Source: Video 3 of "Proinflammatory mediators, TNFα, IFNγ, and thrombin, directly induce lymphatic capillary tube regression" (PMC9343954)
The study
The authors culture human dermal lymphatic endothelial cells (LECs) inside 3D collagen or fibrin gels, in serum-free defined medium, and test how added drugs and proinflammatory mediators affect them.

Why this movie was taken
It is part of the basic description of the culture system, before any mediator is added. LECs were suspended as single cells (2 million per ml) in a fibrin gel containing fibronectin. The medium holds five factors (IL-3, SCF, SDF-1α, FGF-2, insulin) plus the drug mix FIST: forskolin and IBMX (raise cyclic AMP), SB239063 (p38 inhibitor) and tubacin (HDAC6 inhibitor). Single panel, greyscale transmitted light, no fluorescent marker, 10x objective. Stated period 0-48 h, one image every 10 min, played at 12 frames/s; the file has fewer frames than that implies, so the exact time per frame is uncertain. No clock or scale bar. The supplement heading says collagen, but its description and the main text say fibrin.

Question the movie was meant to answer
How do the shape and arrangement of LECs in fibrin with FIST change, if at all, over the first two days?

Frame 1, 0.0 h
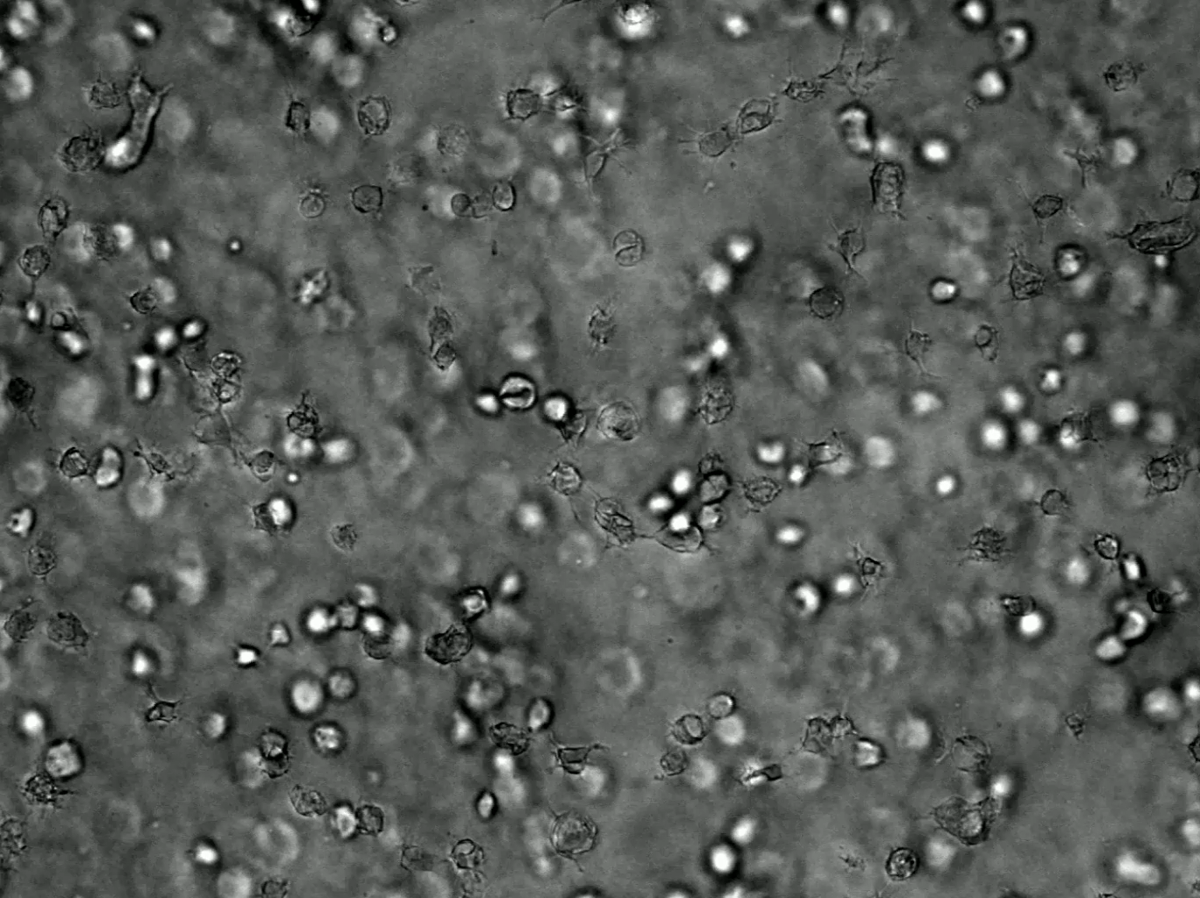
Human dermal lymphatic endothelial cells, which normally line lymphatic capillaries as a thin, junction-linked sheet, have been dispersed here as single cells in a 3D fibrin-fibronectin gel. To rebuild tissue they must grip the matrix, probably through integrins such as α5β1 and αvβ3, extend protrusions, find neighbours and form junctions. In other endothelial cultures, raised cyclic AMP lowers Rho-driven contractility and strengthens VE-cadherin junctions, and HDAC6 inhibition preserves acetylated, stable microtubules. p38 inhibition probably dampens stress signalling. With these drugs and five factors replacing serum, the movie asks whether the cells stay isolated, die, or elongate and assemble.

At the start the population is largely unassembled but already engaging its matrix. Most cells are still rounded and scattered through the gel's depth (the bright blobs are mainly cells outside the focal plane). Many in-focus cells bear fine, branching spikes pointing in several directions, so they are probing the fibrin without a settled axis. A few have elongated, and some sit in pairs, clumps or short chains, with processes reaching toward neighbours. Whether these contacts are true junctions or chance proximity cannot be told without a marker. I see no continuous network or clear lumen yet. The existing spikes suggest adhesion began before recording.

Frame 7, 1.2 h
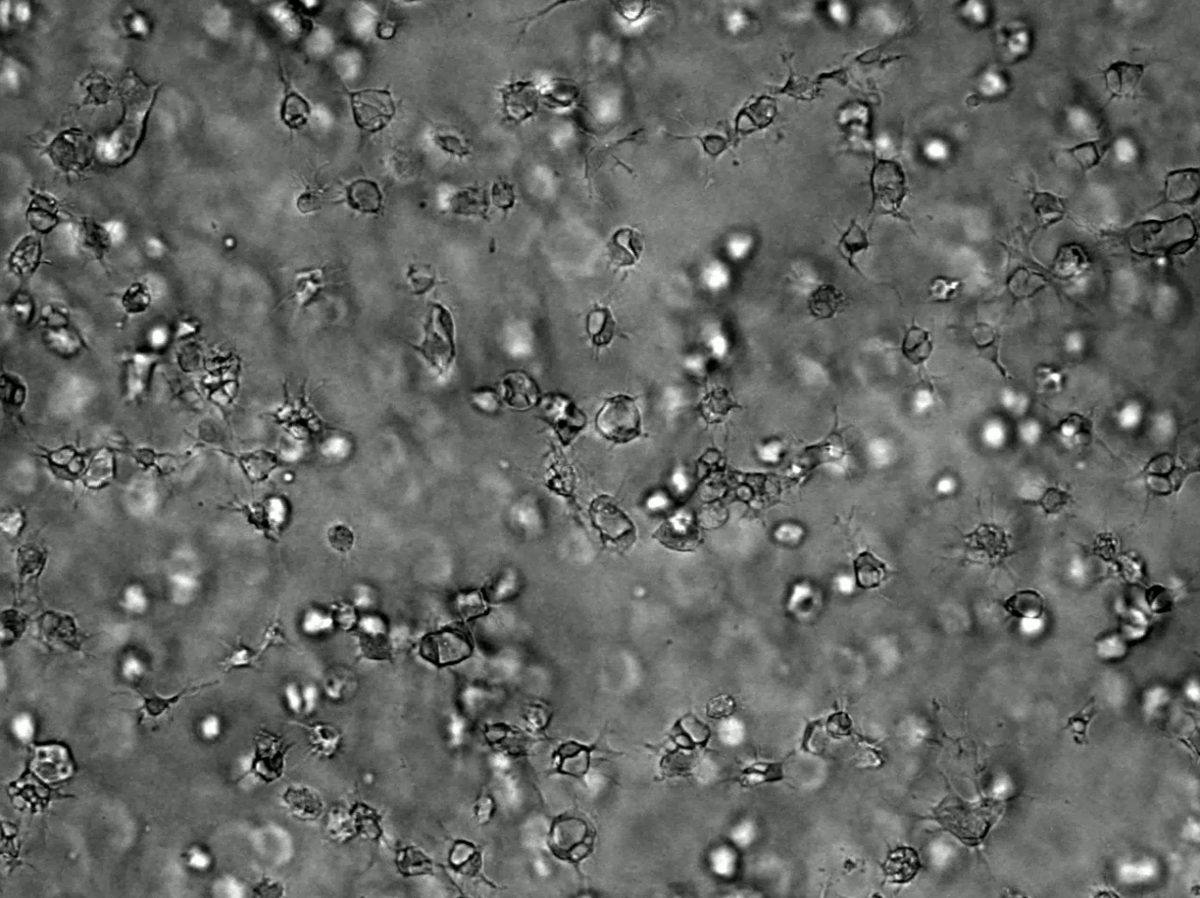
The LECs are shifting from probing the fibrin to anchoring in it and reaching one another. Many spiky cells now carry fewer, longer processes, and some bodies have become angular or spindle-shaped, as if pulled toward their attachment points. This probably reflects actin- and microtubule-supported extension along fibrin fibres gripped by integrins. On the left, separate cells now form a short row bridged by thin processes. Below them, one cell has sent a long process toward a pair that is itself newly linked. Cell bodies move little, so contact so far comes mainly from outreach rather than migration.

Several cells also show larger, clear, sharply bounded interiors. In other 3D endothelial cultures, fusing pinocytic vacuoles begin lumens this way; here they may be vacuoles or early lumens, though swelling or spreading could look similar. One rounded cell below the linked pair now appears as two adjoining halves, possibly a division, but focus change is not excluded.

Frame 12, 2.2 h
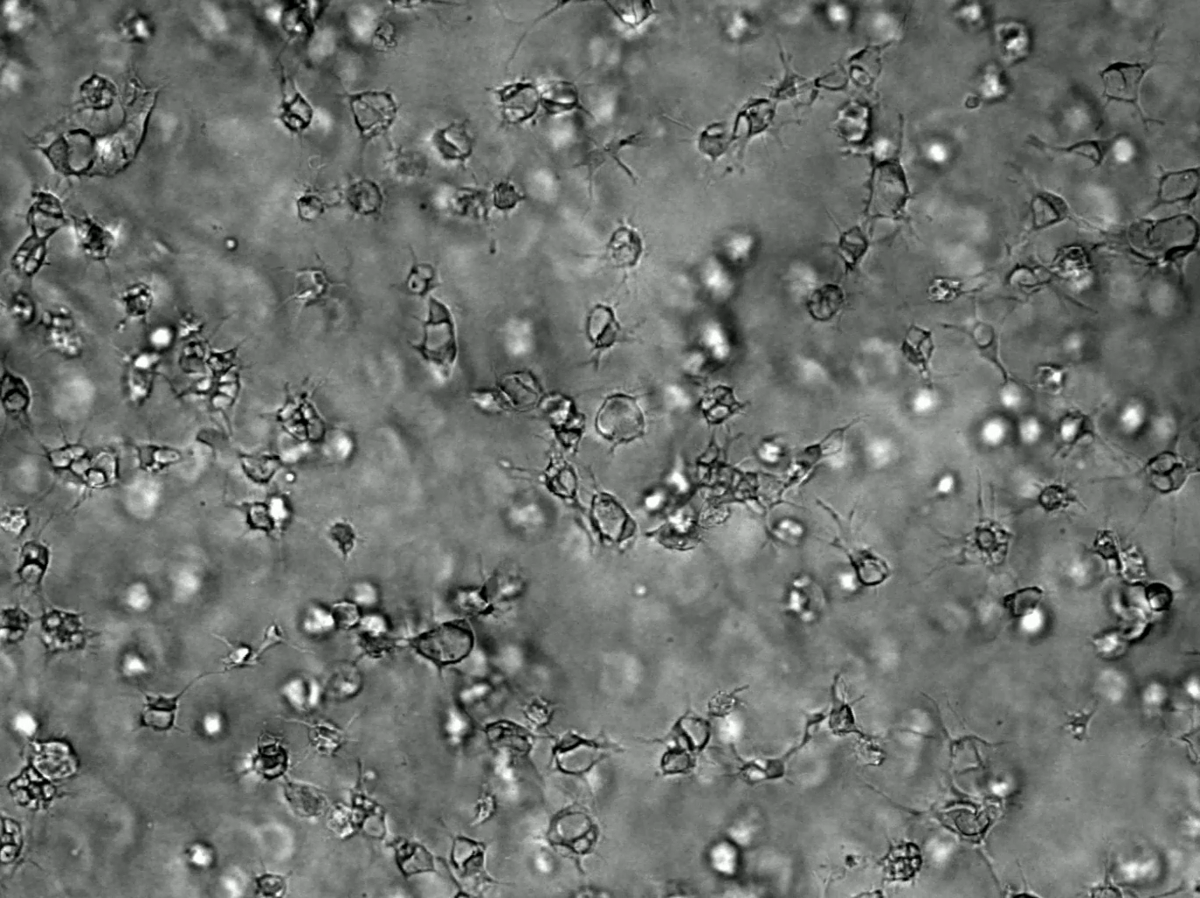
The LECs are now hollowing out while they keep linking up. Clear, sharply walled compartments appear or enlarge in many cells that were solid or merely spiky an hour ago. The clearest case is the cell on the lower left with the long process: a boxy chamber swells beneath its dense body over successive frames, its opposite process withdraws, and the process facing the linked pair persists and now seems to reach it. Other cells hold several small compartments, like grapes. This progressive growth favours vacuoles, probably formed by macropinocytosis and fusion, over simple spreading, though transmitted light cannot show whether they are intracellular or enclosed between cells.

Several chains tighten, notably on the upper right, where adjoining cells become angular and aligned. Contacts are still reversible: a thin bridge in the left-hand row is no longer visible, through retraction or loss of focus. The suspected division is not supported, because its two-halved look comes and goes.

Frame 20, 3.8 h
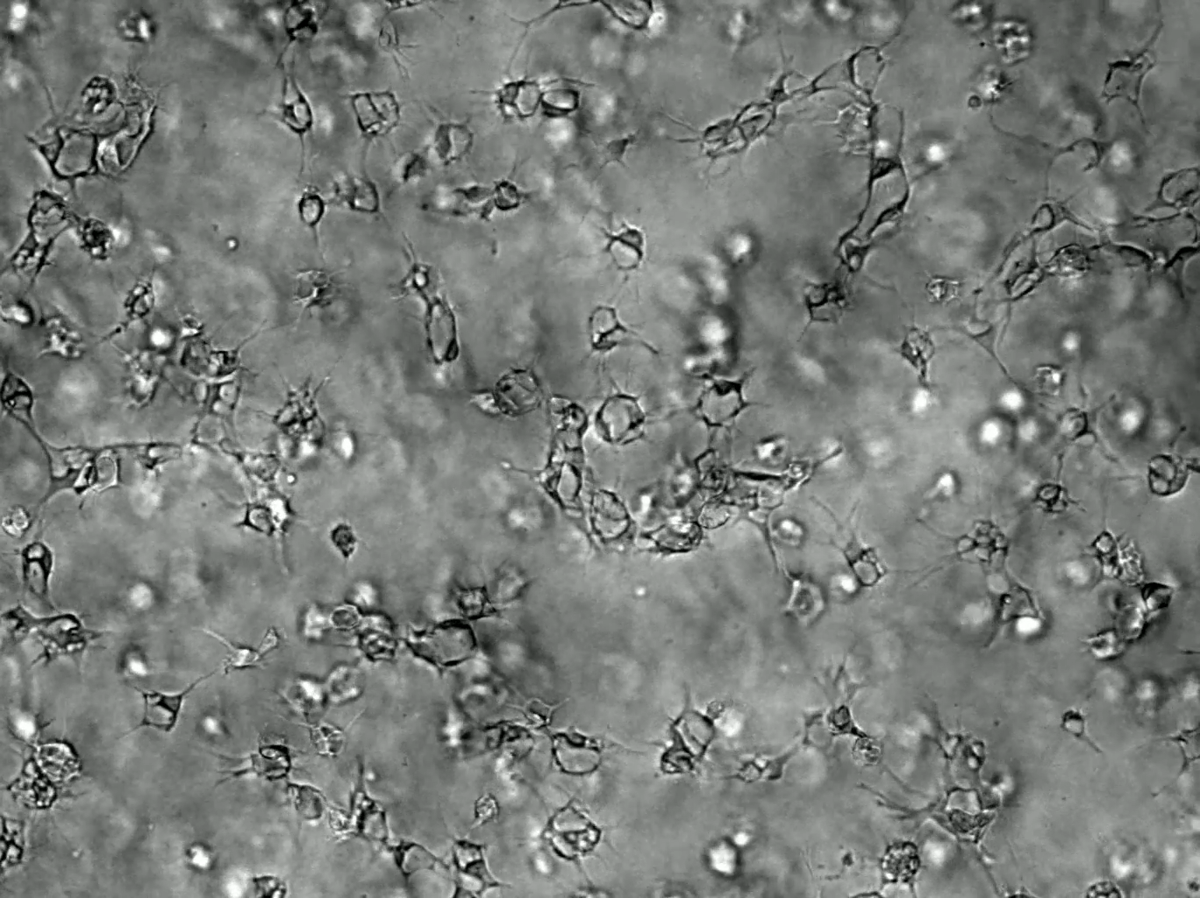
The LECs are joining into multicellular cords, and their hollow compartments are lining up within those cords. On the upper right, separate angular cells become a nearly continuous strand, with chambered bodies drawn out along its axis. In the centre, a string of chambered cells closes ranks beside the large cluster. Process tension on the compliant fibrin probably aligns neighbours, while VE-cadherin contacts, favoured by high cyclic AMP, could stabilise them.

The left-hand row is bridged again and now links to the cell group beside it and to a cell at its far end, so the earlier gap was temporary or out of focus. New compartments open in cells just above the central cluster, but the large chamber at the right edge narrows as its cell becomes part of a thin strand. Chambers can therefore be remodelled, and a shared lumen is not yet demonstrated. Response remains uneven: one small dark cell below the left-hand group stays compact and isolated.

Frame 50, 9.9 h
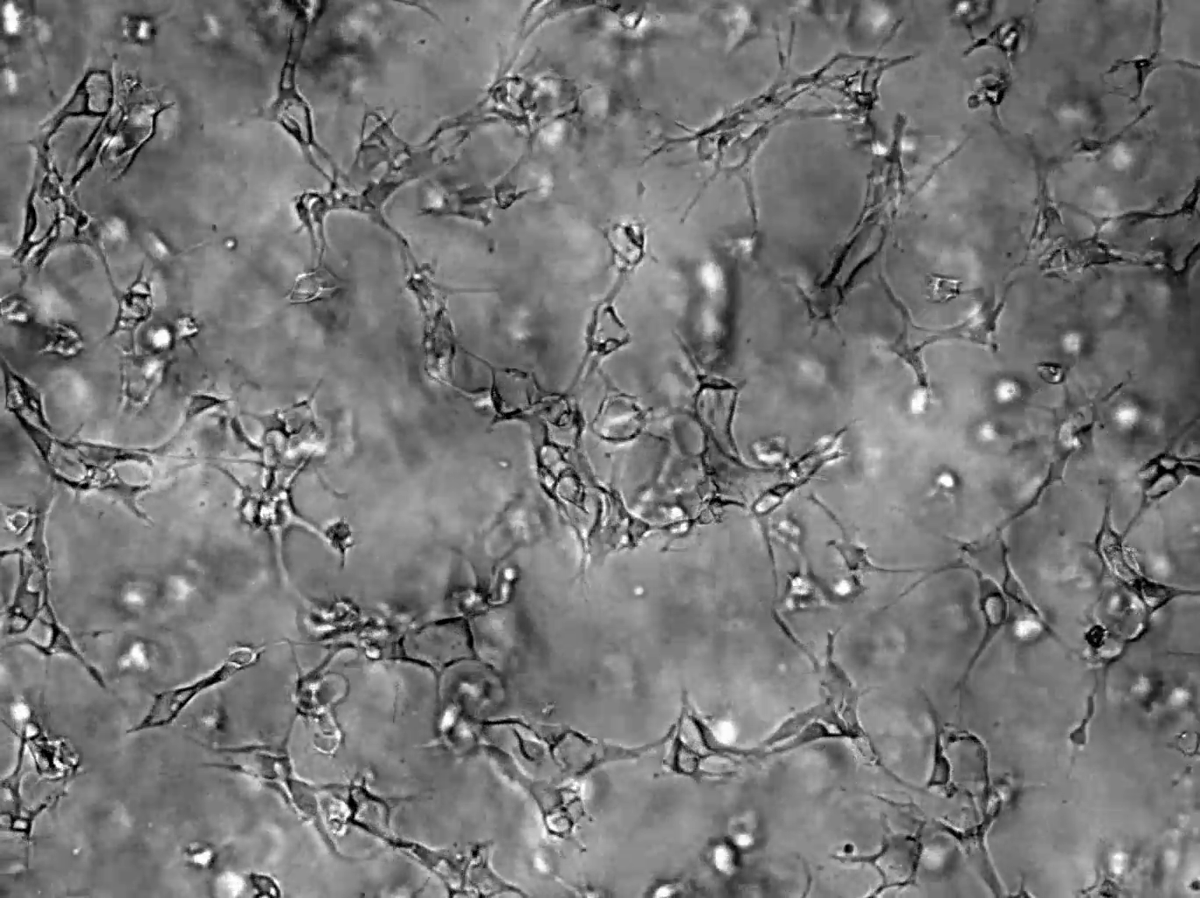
The LECs are now connecting local cords into a branching network with cell-free meshes between them. In the upper left, cells converge on a branch point, and their strand runs down through the long chambered cell to the central cluster. Below centre, separate cells close into a long cord from about 7 h. The smoothly curved margins suggest that cords pull on shared junctions and fibrin, with low but not absent contractility.

Cell bodies now move as well: the lower-left chambered cell and its partner draw together into one spindle. The left-hand group reaches the small dark cell by about 7 h, so it is no longer isolated, though it stays compact. The group then bunches up as its bridge to the row thins, while a new process extends toward the cluster below.

Many round chambers become slender and aligned, as in the upper-right descending limb, whose link to the strand above now looks broken or out of focus. Continuous lumens remain unproven.

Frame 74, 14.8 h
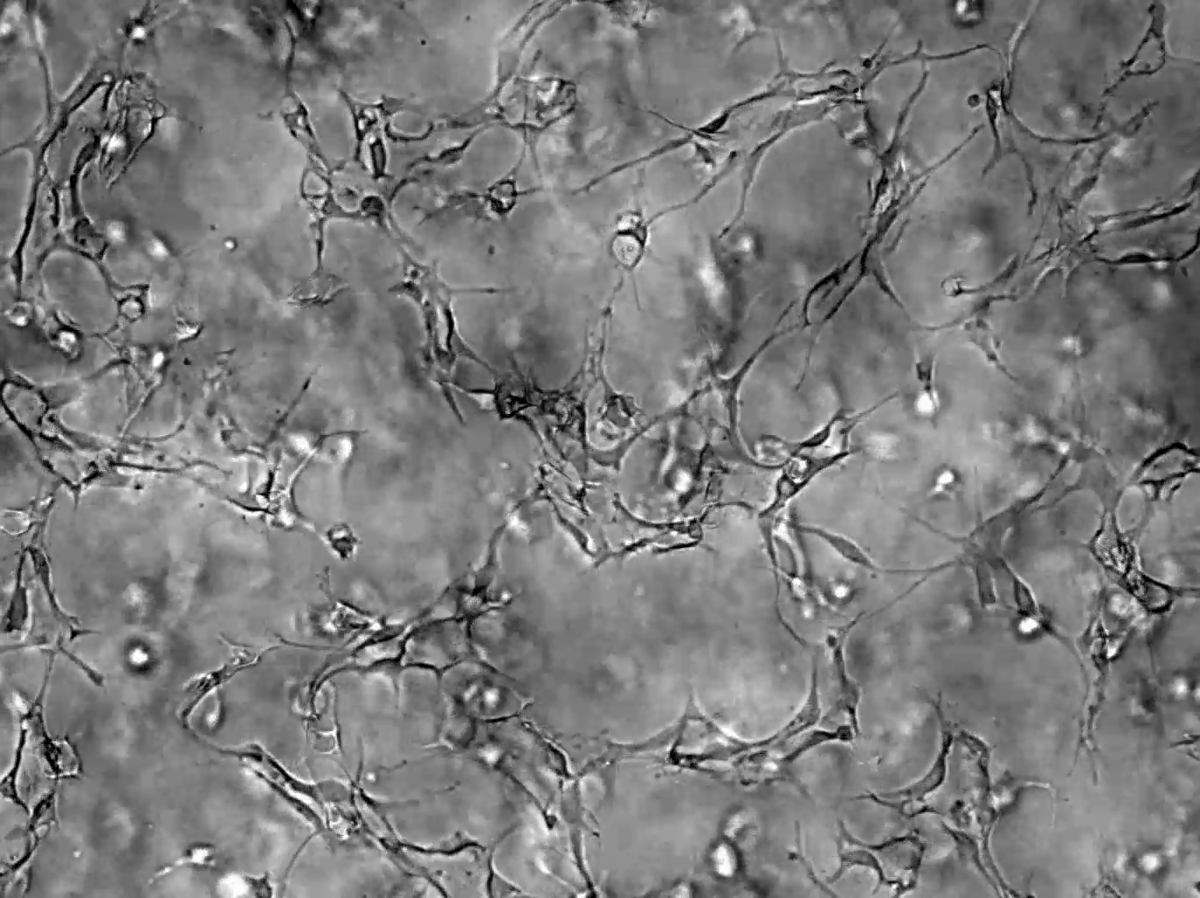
The LECs are now closing the network into loops, while abandoning links that do not hold. The descending limb at the upper right rejoins the strand above by about 14 h, then extends down to the central cluster by 14.8 h. The lower-left spindle meets the cord below at about 12.4 h, and that corner rounds into a loop. A strand from the lower cluster also reaches the central one, helping ring a large cell-free mesh.

Pruning runs alongside. The left-hand group's process to the cluster below fades and breaks between about 11 and 12 h, and the group realigns with its row. Its contact with the small dark cell thins to a thread, is lost by about 12.2 h and returns only at 14.8 h. Probably, contacts that bear tension are reinforced while weak ones retract.

Many wide chambers, including those in the central string and the left-hand row, narrow or disappear as cells elongate. Early hollowing therefore does not simply carry over into wide lumens; compartments may collapse, merge or be redistributed, or leave the focal plane.

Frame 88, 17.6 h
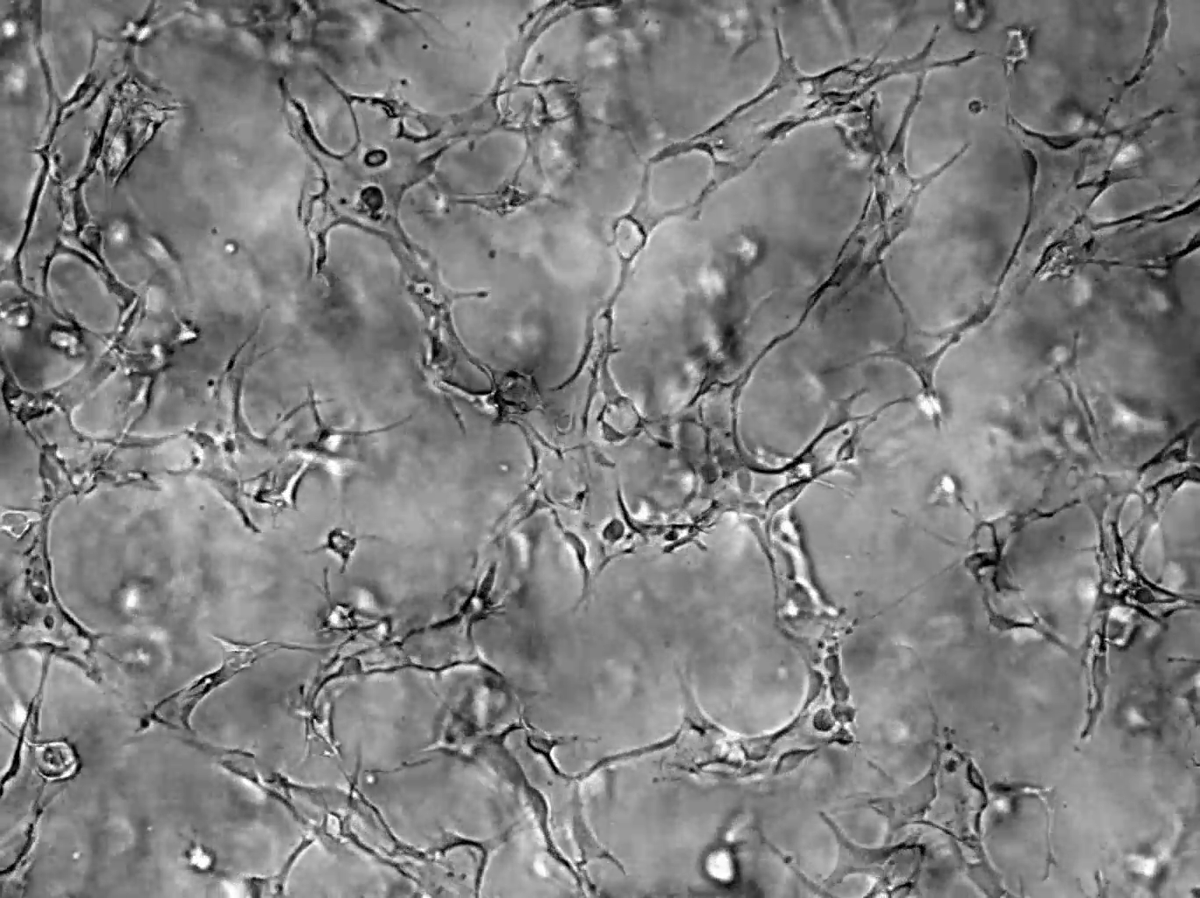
The LECs are consolidating thin, multi-stranded links into broader cords with fewer, smoother borders. In the left-hand row, neighbouring strands merge from about 16 h into a pale band with arched edges, and the column below it gains a similar curved margin. Cells probably spread along one another as junctions mature, while shared tension straightens their outer edges.

The network still trades connections. The pale cell above the central cluster becomes a bridge by 17.6 h, as the free end of the strand above shortens and meets it, closing another loop. On the right of the large mesh, a cell reaching toward the right-hand group withdraws by about 17 h, leaving at most a fine thread. The small dark cell detaches again by 17.2 h.

Dark, round, sharply bounded bodies mark some cords and junctions. Two in the upper-left node persist from about 15 h, while a row of them appears only at about 17-17.6 h in the cord beside the large mesh. They could be vacuoles or lumen compartments, though rounded cells or engulfed debris would look similar. The pale bands may be flattened cells or lumens; transmitted light cannot decide.

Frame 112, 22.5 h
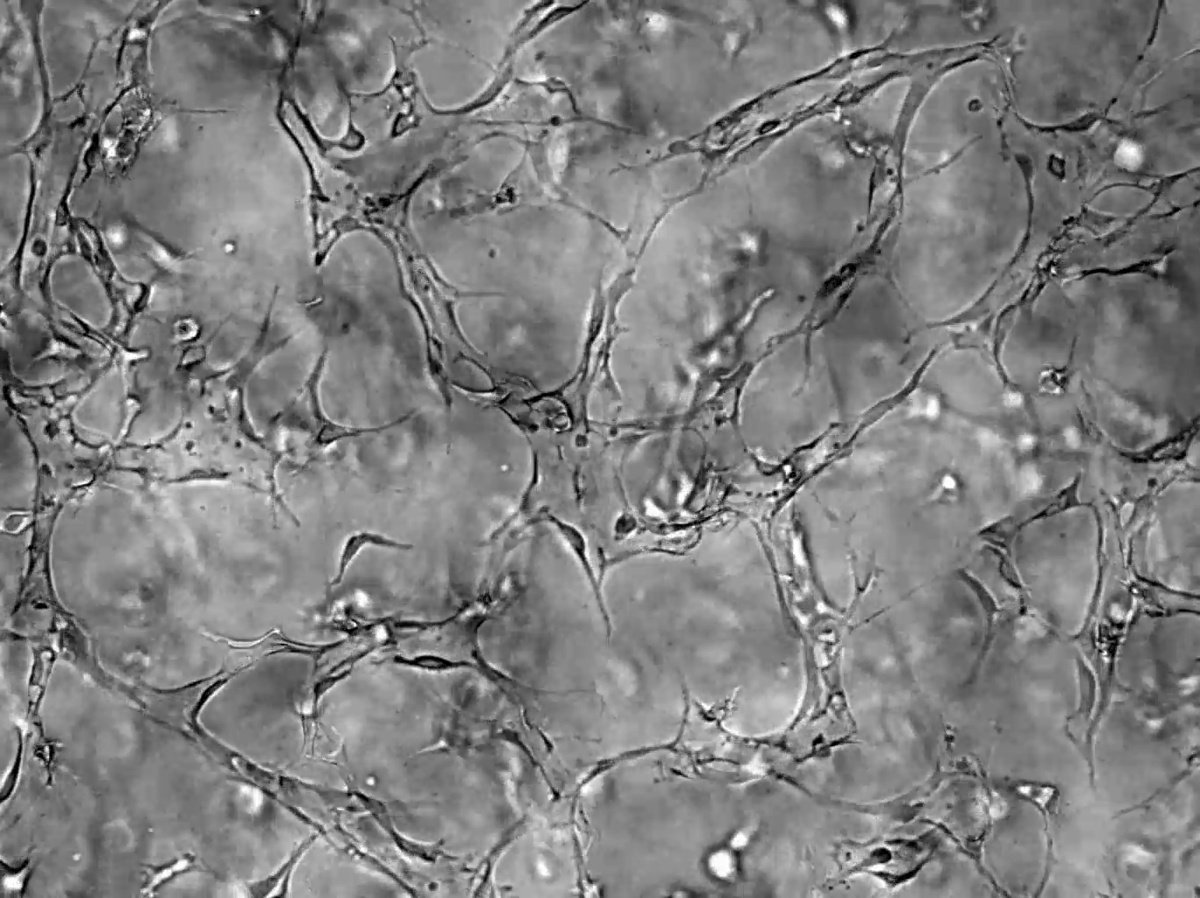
The LECs are joining separate parts of the network into longer, smoother cords. The left-hand column reaches the lower-left corner by about 19 h, and by 22.5 h the join is a broad, continuous arc. On the right, an arm from the central cluster meets the right-hand strand at about 20-21 h, making one long diagonal cord. Above the central cluster, the pale bridging cell collapses at about 19 h and its link lengthens into a thin cord up to the upper-right strand; by 22.5 h a process from the upper-left group joins it, making a three-way node. The small mesh where this link meets the strand opens and fades at about 21.5 h, leaving only a faint outline, so it may have broken or left focus. Cells probably slide and zip together along new contacts while shared tension straightens them. The upper-right strand's nearly parallel borders would suit a tube, but a lumen is unproven.

Most dark round bodies in the upper-left node and beside the large mesh disappear by about 19-20 h. Such turnover fits transient vacuoles, though cell movement or focus could contribute.

The small dark cell keeps a compact body, though it bears several fine processes at about 18-20 h. After about 21 h it stretches into a curved spindle without joining neighbours, so its long compact phase was not lost viability or inability to spread.

